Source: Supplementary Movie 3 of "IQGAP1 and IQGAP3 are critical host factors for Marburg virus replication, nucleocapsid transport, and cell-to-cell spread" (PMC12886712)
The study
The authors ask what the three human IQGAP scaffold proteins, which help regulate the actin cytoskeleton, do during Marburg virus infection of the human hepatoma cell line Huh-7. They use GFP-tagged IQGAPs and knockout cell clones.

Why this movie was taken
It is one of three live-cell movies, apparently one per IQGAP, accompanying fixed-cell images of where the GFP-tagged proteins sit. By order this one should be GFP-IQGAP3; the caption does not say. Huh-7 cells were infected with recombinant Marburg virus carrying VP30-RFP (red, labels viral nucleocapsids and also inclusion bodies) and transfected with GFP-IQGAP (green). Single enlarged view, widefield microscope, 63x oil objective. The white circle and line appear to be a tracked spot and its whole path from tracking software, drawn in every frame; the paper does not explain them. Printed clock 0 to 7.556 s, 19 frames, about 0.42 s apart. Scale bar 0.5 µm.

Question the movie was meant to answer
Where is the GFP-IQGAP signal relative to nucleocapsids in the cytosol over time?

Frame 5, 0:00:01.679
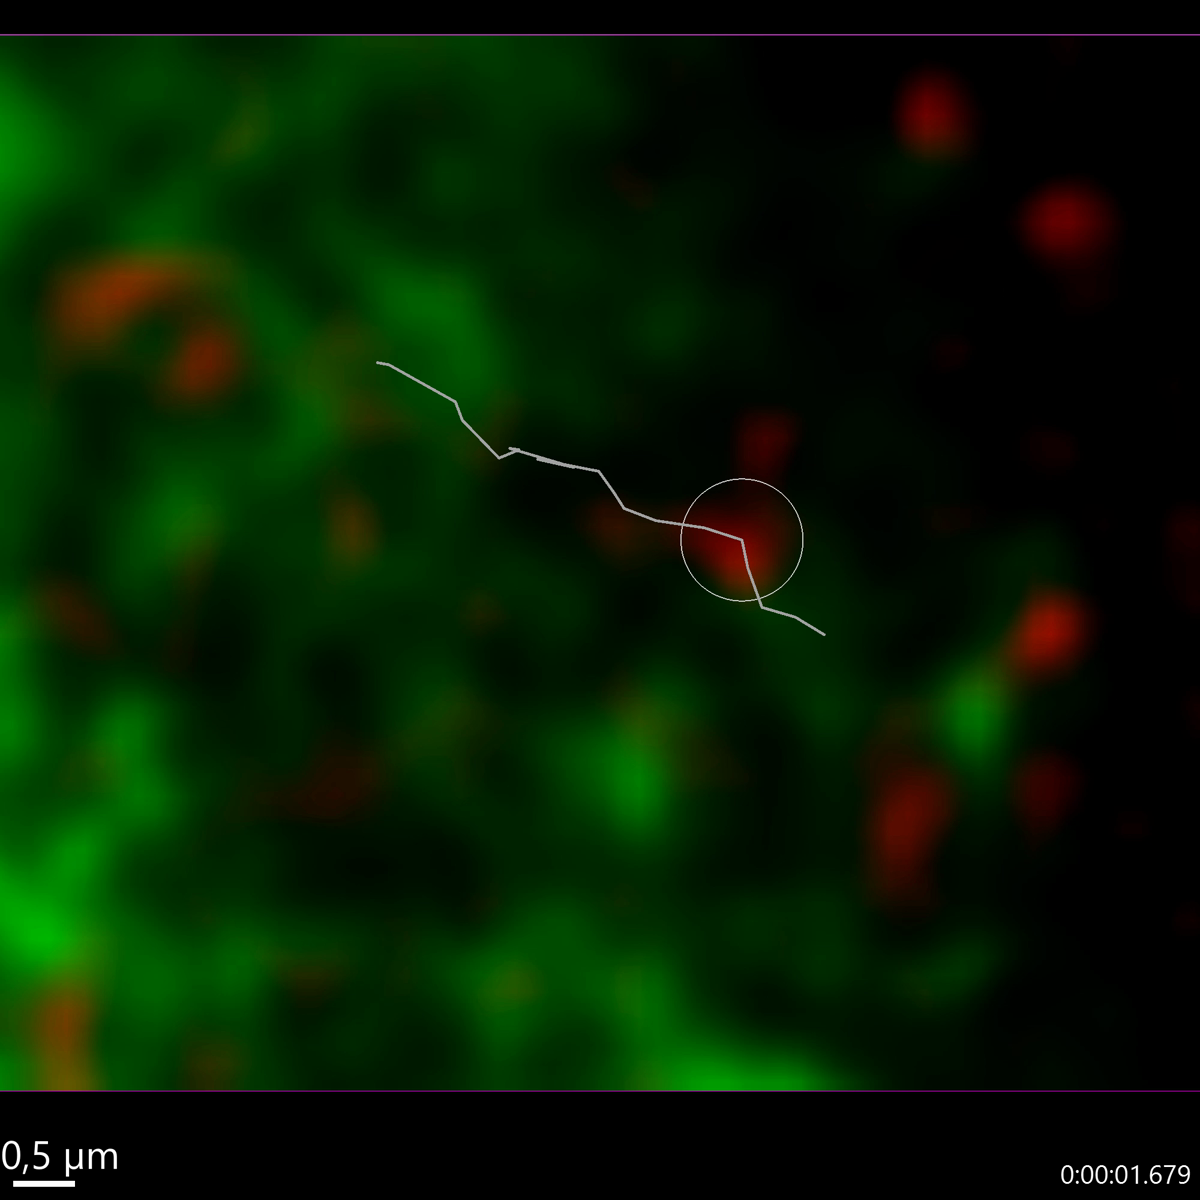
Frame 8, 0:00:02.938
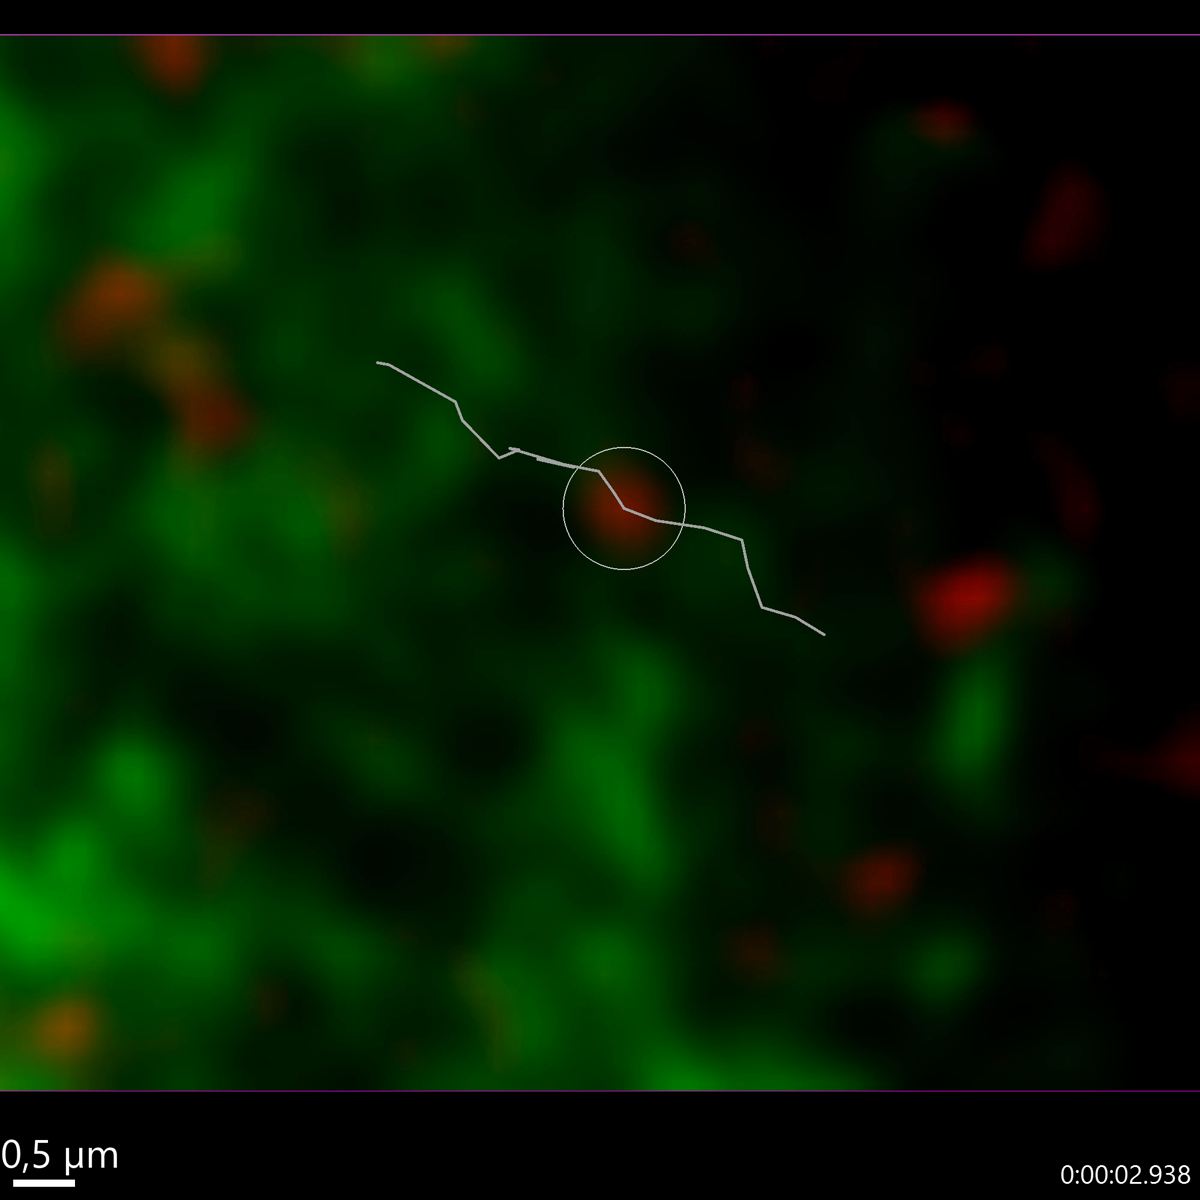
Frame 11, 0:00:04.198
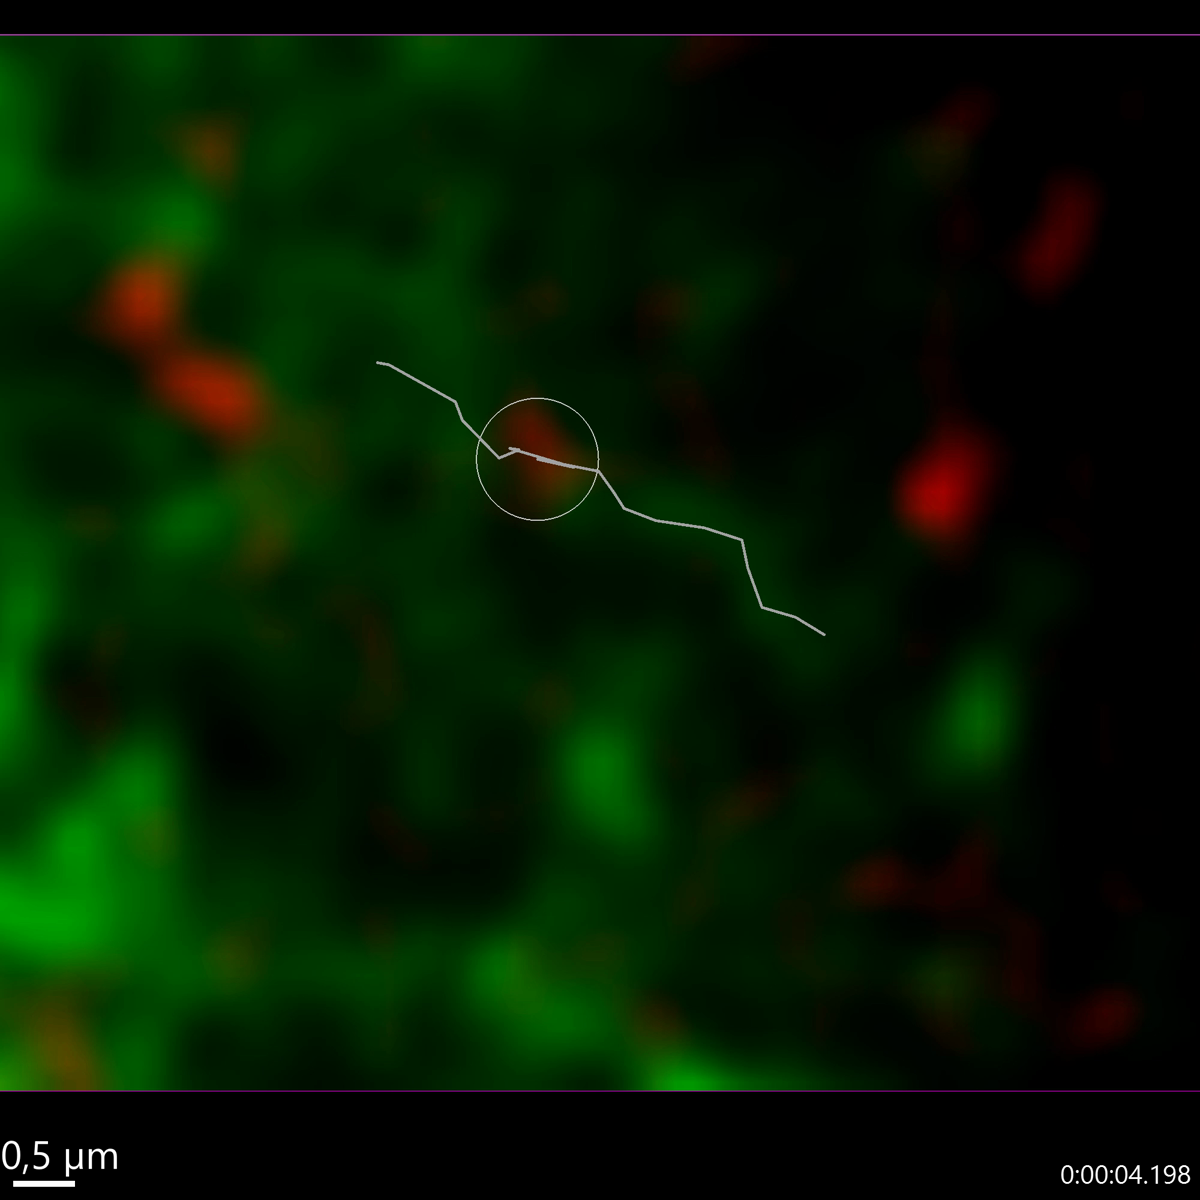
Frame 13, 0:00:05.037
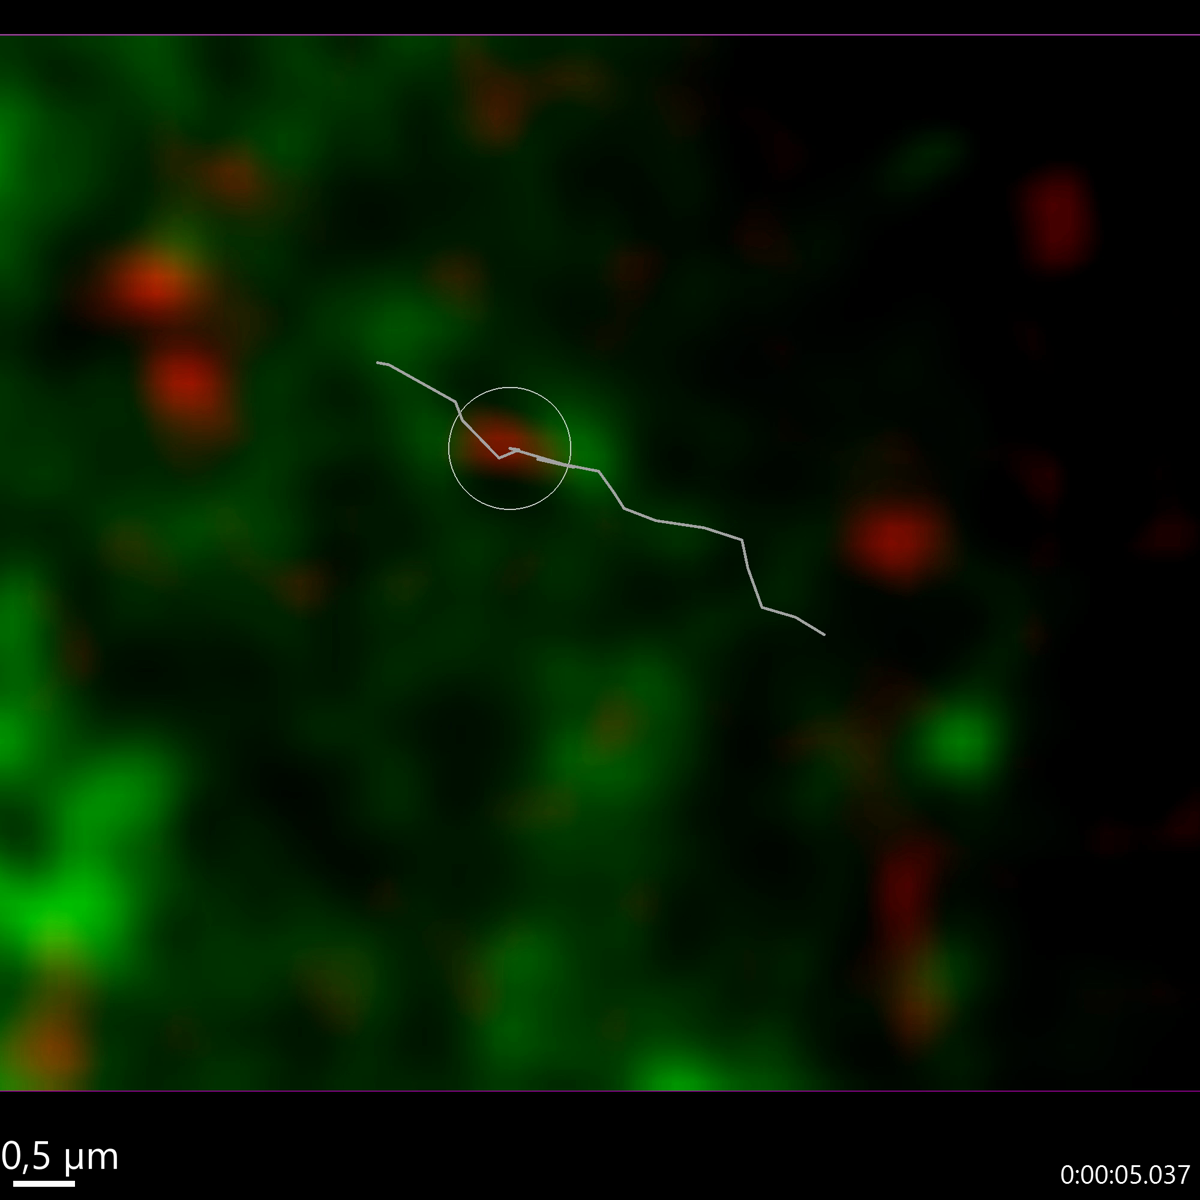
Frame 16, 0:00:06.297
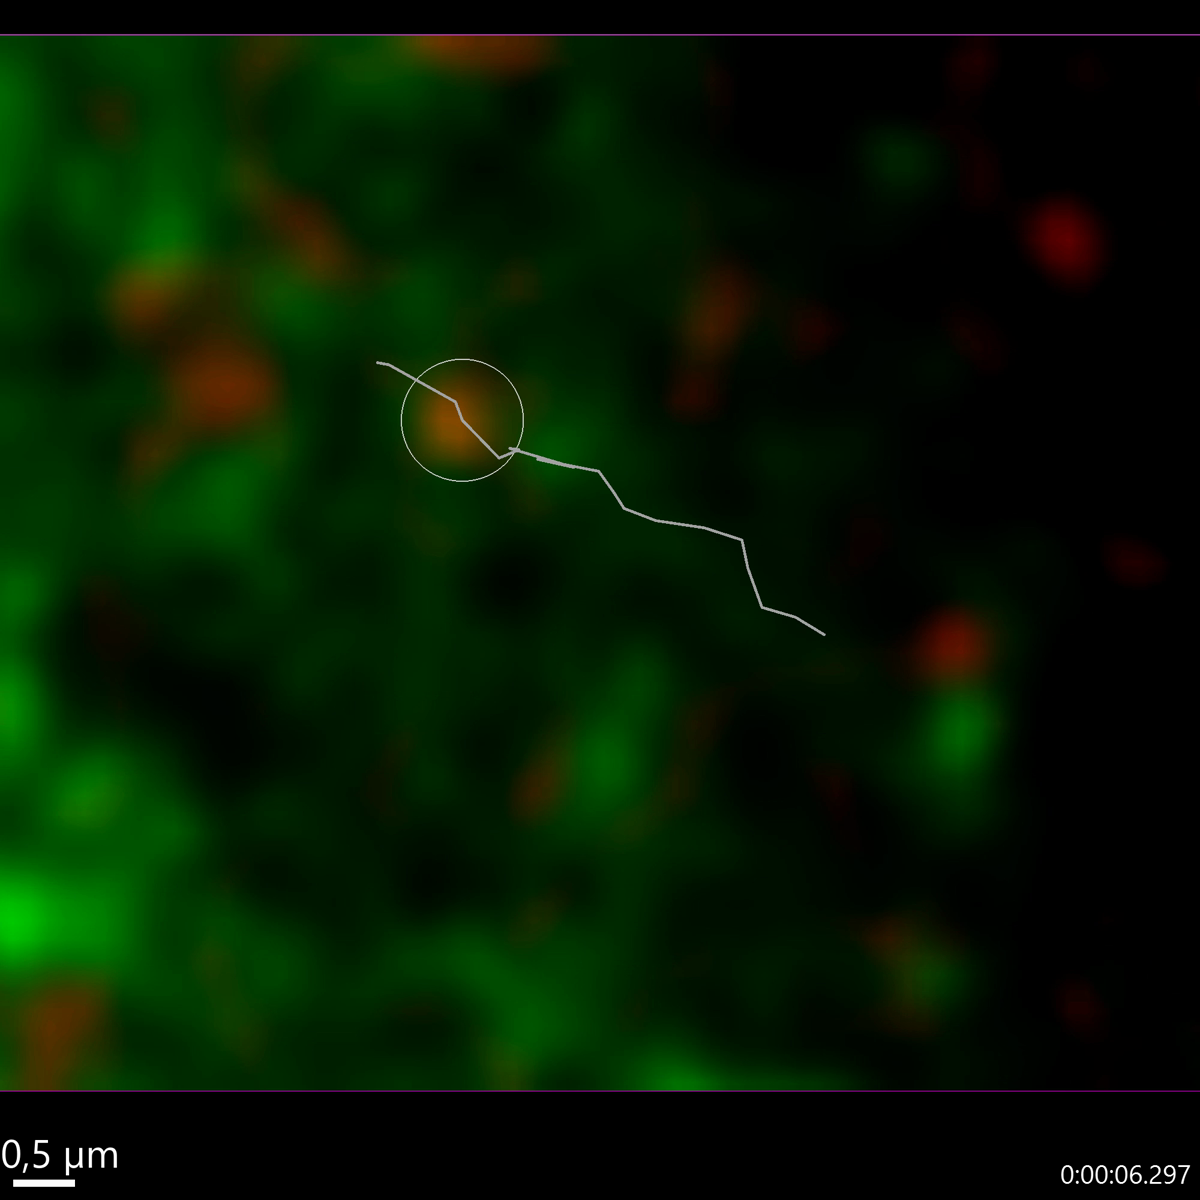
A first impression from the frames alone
The gap to the trail seems to shrink when the nucleocapsid slows, suggesting a fixed delay rather than a fixed distance. Frames show: while the body runs at about 0.8 µm/s the GFP band is strongest well over half a micrometre behind it, about 1-1.5 µm by frame 11. Around the near-stall the bright patch sits only about half a micrometre behind the rod's centre, close to its rear end. In both cases GFP rises about 1 s after passage. Inference: IQGAP may join filaments after they form, through slow binding or because it prefers aged or crosslinked actin, rather than sit at the polymerizing surface. That would place it in tail maintenance or turnover rather than in starting the push. One particle and few speeds make this tentative.

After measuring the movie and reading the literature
IQGAP trail starts near the nucleocapsid's rear
In three movies, one particle each, a fluorescent IQGAP trail starts about half a micrometre behind a moving Marburg nucleocapsid's centre, near its rear end, as labelled actin does in two other movies, so a fixed one-second delay is not supported, although a shorter delay cannot be excluded.

The test that would settle this, IQGAP and actin imaged together on one nucleocapsid at several speeds, cannot be run on these movies. The tests that can be run go against a fixed one-second delay, and leave a shorter one open.

A Marburg nucleocapsid crosses the field at about 0.54 µm/s and leaves a GFP-IQGAP trail. The trail is real: green along the path rises 28.7 grey levels after passage, against at most 5.0 on 72 displaced copies of the path. In the single near-stall, frames 12-15, the brightest patch lies 0.55 µm and the front 0.25 µm behind the rod's centre, against 0.88 and 0.42 µm otherwise; dropping frame 12, where the red almost vanishes, does not change this. But it is one stall of one particle. At the next slow step, frames 18-19, the front gap is unchanged (0.41 against 0.42 µm), and while moving in frames 10-11 it falls to 0.10-0.15 µm. Simulations on this track cannot separate delay from distance by the front gap.

The other movies add speeds down to about 0.1 µm/s. In 6 of 6 particles, three with IQGAP and three with actin, the tail's averaged half-rise lies 0.32-0.63 µm behind the centre, within 0.25 µm of the nucleocapsid's own rear edge. A fixed clock would have to read 0.7, 1.3, 3.6 and 4.2 s in movies 3, 2, 1 and 4.

Distance alone is not the whole story. In 4 of 4 movies tested the front gap is smaller in the slowest third of frames than in the fastest, actin included. Across the six particles the offset grows with speed by 0.30 s (leave-one-out 0.11-0.55 s) on top of 0.39 µm. Movie 2 fits best with 0.66 s plus 0.30 µm, movie 3 with only 0.08 s. None of the within-movie front-gap correlations is significant, and constructs and cells differ.

My reading, at about 70%, is that the tail starts near the rod's rear end and brightens in place, so a 'one-second delay' from the centre is largely the time half a rod takes to pass. A pulse of assembly may have made the bright patch at frame 12; that is untested. A short delay is possible, but actin's similar trend gives no reason to assign it to IQGAP.

The source paper reports contrail-like IQGAP at the rear end, and IQGAP1 comet tails were published in 2014. In the passages, Figs 1 and 4 and supplementary figures examined, no gap or delay is measured. A role in tail maintenance does not follow.

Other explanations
1. Fixed delay of about 1 s, measured from the rod centre, as the reader proposed. For: the stall frames; in movie 3 alone delay (0.67 s, rms 0.225) and distance (0.211) nearly tie. Against: no common delay across particles (0.7-4.2 s) and a similar offset for actin. About 5%.
2. Half-rod length plus a short delay (about 0.1-0.7 s). For: slow-third/fast-third differences in 4 of 4 movies, the across-particle slope, movie 2's mixed fit. Against: movie 3's best mixed fit has only 0.08 s; six particles, three constructs; actin in movie 4 shows the same trend, so it need not be IQGAP-specific; sequential colour exposure, whose order was not found, or jitter in the tracked position could give part of it (inference). About 20% as a biological delay of any label, 10% as one specific to IQGAP.
3. A pulse at frame 12 sets the peak gap. For: the patch appears in one frame near 2.95 µm and persists; pulsative actin tails are described for Ebola structures. Not tested here; compatible with the best explanation.
4. Drift or repeated frames: green shift under 0.5 px except 2.2 px at two steps (0.02 µm), no repeated frame. Cannot create the trail. The frame 12 tracking error adds noise, but removing that frame leaves the stall gap small.

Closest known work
Nearest: PMC4199773 (opened, passages): IQGAP1-YFP like comet tails at the rear end of rocketing Marburg nucleocapsids, one frame per 2.34 s. Same phenomenon for IQGAP1; no gap or lag in the passages read.
PMC12886712 (source, opened, passages): the same for all three IQGAPs; no gap analysis.
PMC7407605 (opened, passages): pulsative, Arp2/3-dependent actin tails at the rear end of Ebola nucleocapsid-like structures; IQGAP1 only a candidate.
PMC3891563 (listing only): baculovirus comet architecture; not opened.
Left as new: only the numbers for the offset, and an unproven weak dependence on speed.

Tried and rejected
Gap-speed correlation within movie 3: cannot separate front-gap models in simulation. Pure-delay and pure-distance fits within one movie: near ties. Local half-rise delay against speed: speeds vary too little, and positions beyond about 3.9 µm are contaminated by earlier green near 4.3 µm. Absolute-threshold front: also no significant correlation in movies 1 and 2. Removing frame 12: the stall result stands. My first version called the gap independent of speed; the slow-third/fast-third test showed a weak trend, so that is withdrawn.

